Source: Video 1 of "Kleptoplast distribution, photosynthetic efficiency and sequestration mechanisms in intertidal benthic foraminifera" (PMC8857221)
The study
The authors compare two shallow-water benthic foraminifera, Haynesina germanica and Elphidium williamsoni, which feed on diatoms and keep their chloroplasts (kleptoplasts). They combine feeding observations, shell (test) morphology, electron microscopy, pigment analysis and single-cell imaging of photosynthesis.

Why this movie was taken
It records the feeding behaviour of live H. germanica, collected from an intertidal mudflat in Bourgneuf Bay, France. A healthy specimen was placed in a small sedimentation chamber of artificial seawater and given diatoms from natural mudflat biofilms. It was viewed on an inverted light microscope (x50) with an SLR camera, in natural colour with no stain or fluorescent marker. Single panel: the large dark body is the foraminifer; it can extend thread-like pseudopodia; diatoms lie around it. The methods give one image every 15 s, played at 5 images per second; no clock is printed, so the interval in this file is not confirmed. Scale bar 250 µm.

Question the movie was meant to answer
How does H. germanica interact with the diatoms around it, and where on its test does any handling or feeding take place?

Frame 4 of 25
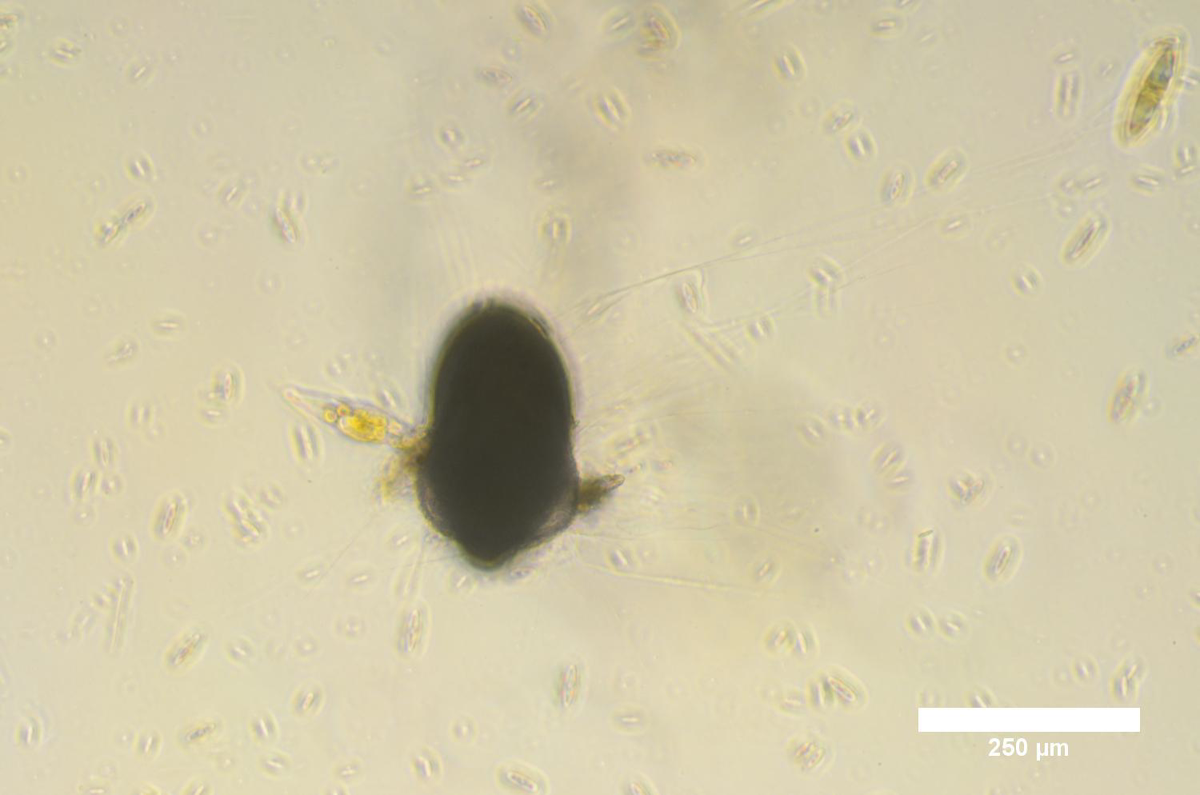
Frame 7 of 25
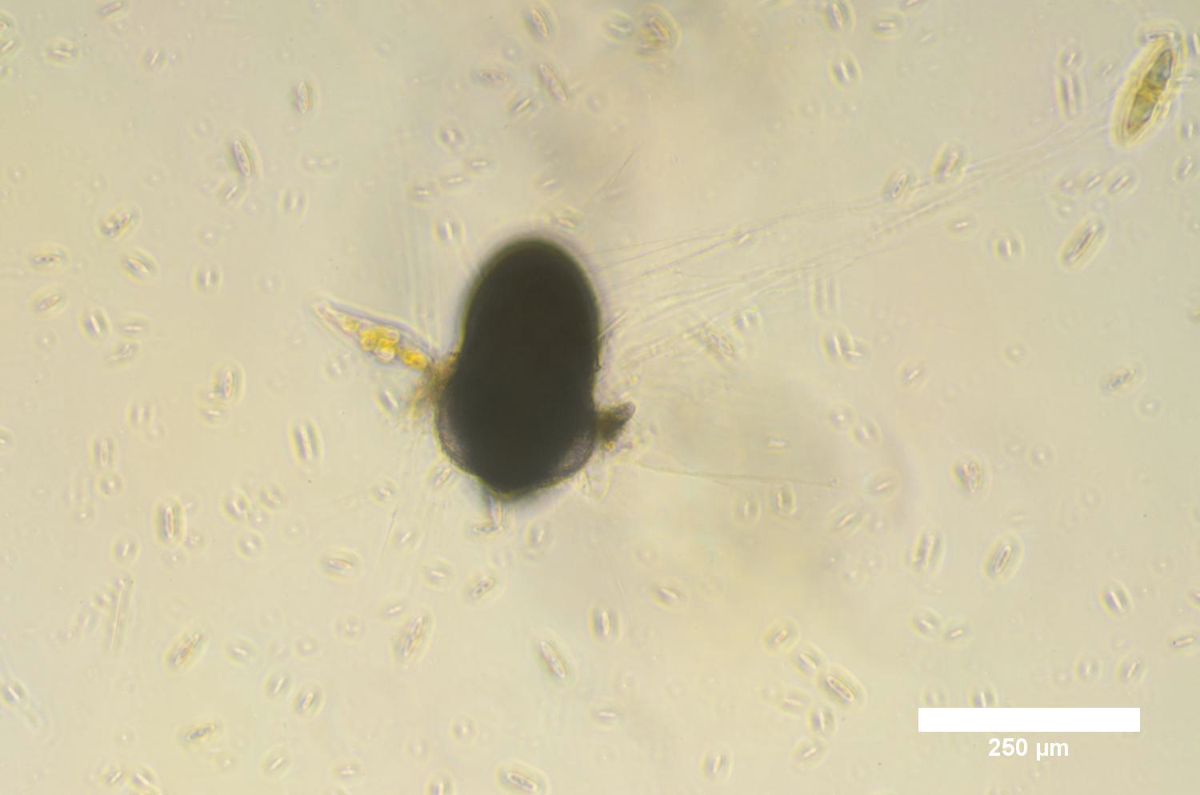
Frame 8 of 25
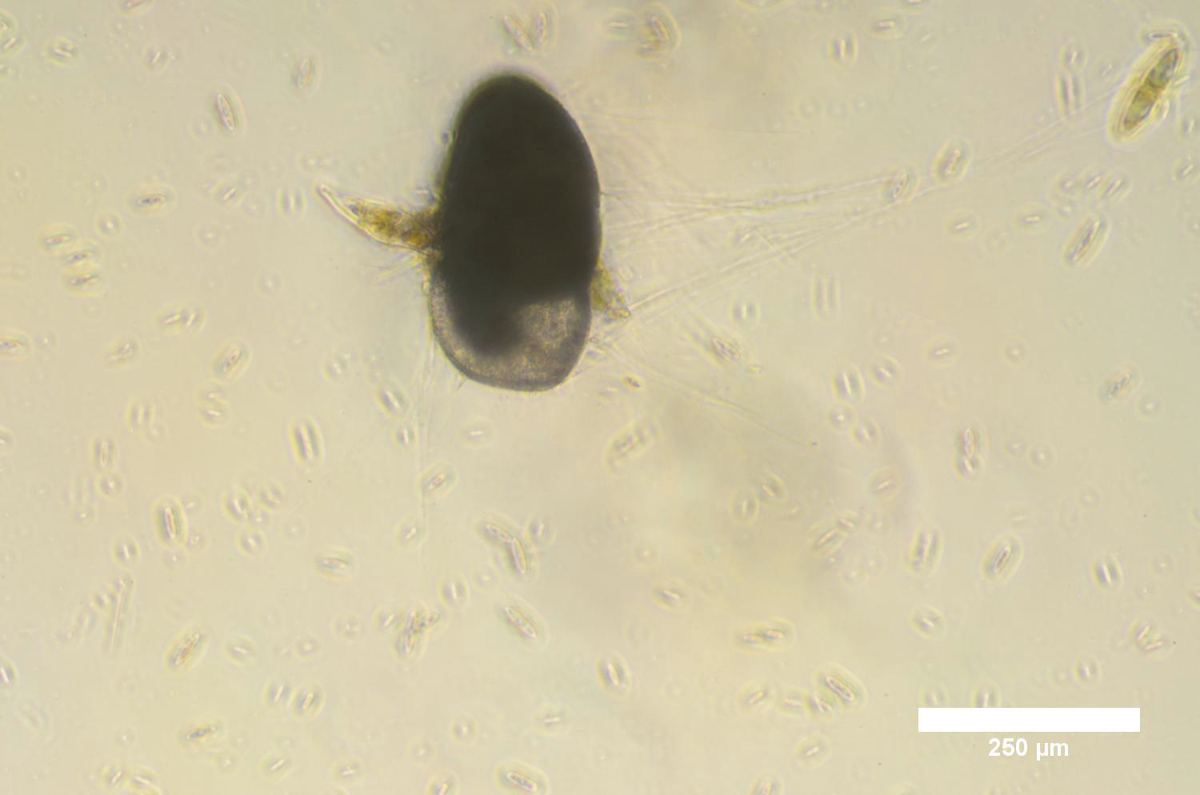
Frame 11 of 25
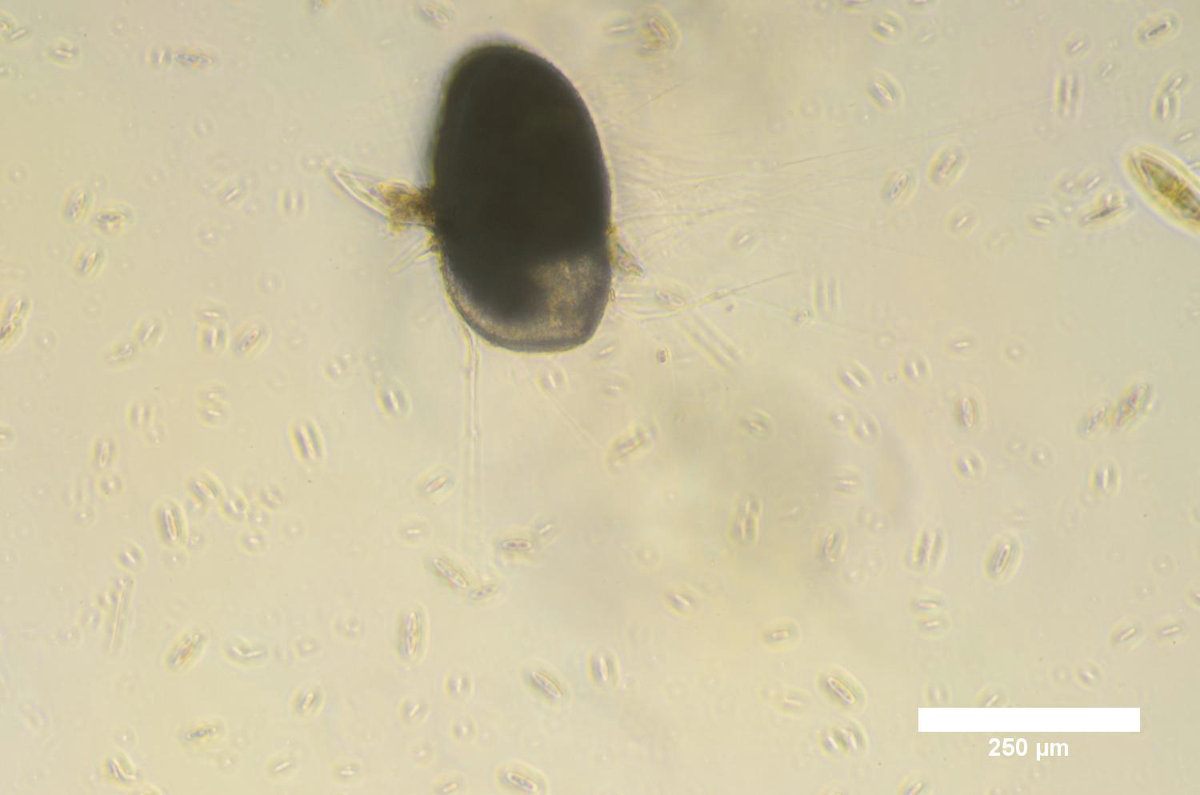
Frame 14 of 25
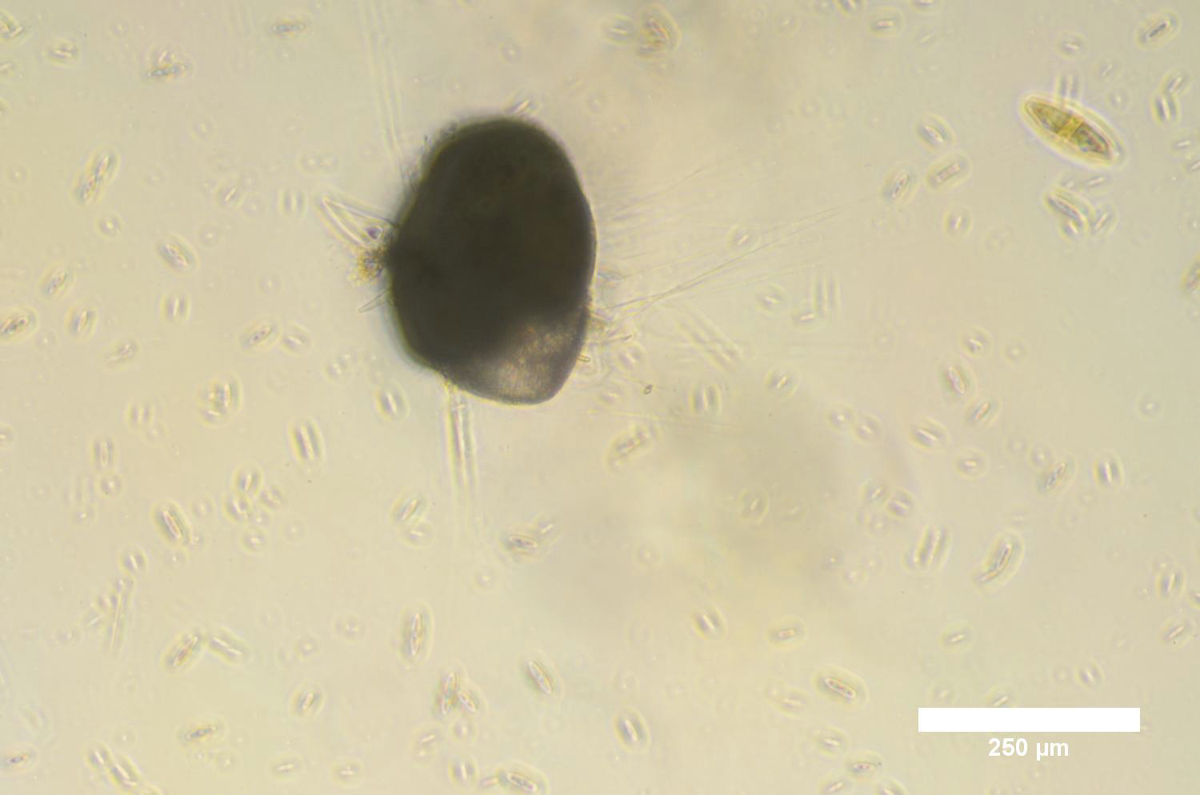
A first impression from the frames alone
Diatom contents remain outside the test as a plume, tuft and then collar. Seen: golden-brown material stands outside both frustule and test from frame 4. It shrinks to a tuft, is mostly hidden during the roll, and reappears as a ragged collar in frames 20-25, when the visible frustule is already clear. Inference: the cell keeps extracted contents in reticulopodia outside the test before ingestion, perhaps sorting plastids from waste. That would matter for kleptoplasty, because plastids could be selected before entry. A slow queue or waste awaiting discard would look the same.

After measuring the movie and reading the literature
Brown matter clings to a feeding foraminifer's waist
In the one animal filmed, brown material does sit outside the shell beside the diatom being emptied, but it is already there while the visible part of that diatom is still full and its later reappearance goes with the shell rolling, so the movie cannot show that the cell stores or sorts this diatom's contents outside.

What the material is cannot be tested here: no fluorescence, no resolved plastid, and the held end is hidden. All that follows is one animal, one meal.

A live Haynesina germanica holds a large diatom by one end at its waist. The first reader saw golden-brown matter outside the shell, and read it as this diatom's contents passing from plume to tuft to collar, perhaps while plastids are sorted.

The matter is real: outside both shell and frustule in frames 4-7, a small tuft in 12-15, a ragged collar in 20-25 beside a clear frustule.

The chain linking these stages is not shown. First, timing. The plume is visible by frame 3 and large by frame 4, yet the visible frustule interior reads 682, 869, 951 and 800 units in frames 1, 3, 4 and 7 while the outside window goes from 125 to 505 and 441. The frustule empties later, in frames 8-13. Second, amount. The tuft measures 105-115 units in frames 13-15 and the collar 358-418 in frames 21-25, with no new source seen. Third, orientation. From frame 13 the signal rises when the shell turns from broadside to edge-on (r = -0.97; -0.90 to -0.97 at six settings).

The third point is one switch. Among the seven broadside frames there is no relation (r = -0.15), and the opposite side of the shell does not follow orientation. So I lowered my confidence in a standing mass to 55%.

Other possible sources exist. A clump and a second frustule occupy the opposite side; its colour drops from 257 to 53 in one step at a roll, so emptying is not proved. In Video 2, one Elphidium williamsoni carries brown clumps whatever the stage of its meal.

Best reading, inferred: food remains and debris caught in the toothed depressions of Fig. 1C-D, probably including some of this diatom, whose contents bunch at its mouth in frames 9-14. A leak from the hidden end remains at 35%. Colour does not help: a free intact diatom also reads brown.

The paper reports extracellular cracking and removal at the aperture but not the collar. The sorting idea is in print: Khanna et al. 2013, opened, credit Bernhard and Bowser 1999 with tubercles that separate chloroplasts and sort particles before ingestion. The 1999 paper was not read. Chlorophyll fluorescence with the shell held edge-on from before capture would settle the origin.

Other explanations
A. Contents of this diatom, leaked or drawn out and held outside for a while: about 35%. For: plume at the cracked end; contents bunched at the mouth in f9-14; rise over f1-5. Against: visible interior not depleted as the plume appears; late collar 3-4 times the visible f13-15 tuft with no new source seen, though material hidden by the shell could supply it. The held end is hidden; only 119-143 px (about 135-162 um) of frustule shows.
B. Selective holding or sorting of plastids: about 5%. For: position among teeth said to sort particles. Against: no plastid resolved, no selection seen; untested.
C. Optical artefact as the whole explanation: about 2%. Rim halo explains most of the frame-1 window signal, and focus may explain part of the gold-to-brown change at f7->8.
COLOUR DOES NOT DECIDE: plume red/yellow 0.79 vs held diatom 0.03 in f4, but the held diatom reads 0.71 in f8 and a free intact diatom reads brown in f1 (502 of 575 strongly coloured pixels).

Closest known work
NEAREST OPENED: PMC3866275 (Khanna et al. 2013). H. germanica SEM; diatom frustules counted in the apertural region (7, 2, 0 at rising CO2) and diatoms impaled on teeth. It cites Bernhard & Bowser 1999 for tubercles breaking up food and detritus aggregates, separating chloroplasts from prey and sorting particles before later ingestion, and Austin et al. 2005 for extracellular cracking of Pleurosigma. Same: site, and the sorting idea in print. Differs: fixed specimens, no time course. Neither cited paper was found by search or read.
PMC8857221 (opened): same movie; extraction at the aperture reported.
PMC9666909 (opened by keyword): diet by metabarcoding; no collar in passages returned.
PMC5322967, PMC6547873, PMC7889916: listed, not opened.
LEFT AS NEW: only the description of a brown mass outlasting the clearing of one visible frustule, in one animal; its nature is unknown.

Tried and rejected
Colour as a test of origin: rejected. First broad left-side segmentation: replaced, as it mixed frustule and plume. Sector sums for f1-12 contain the frustule and are not read as plume. Free-diatom box in f20 missed the diatom and is not used; the f21 collar box in a check also missed most of the collar. Strict mass balance: not possible, held end hidden and absorbance changes with focus. Orientation as a graded effect: not supported within broadside frames, and the right side does not follow it. A gradual emptying of the right frustule in f8-12: withdrawn, the drop is one step. Searches gave nothing closer.

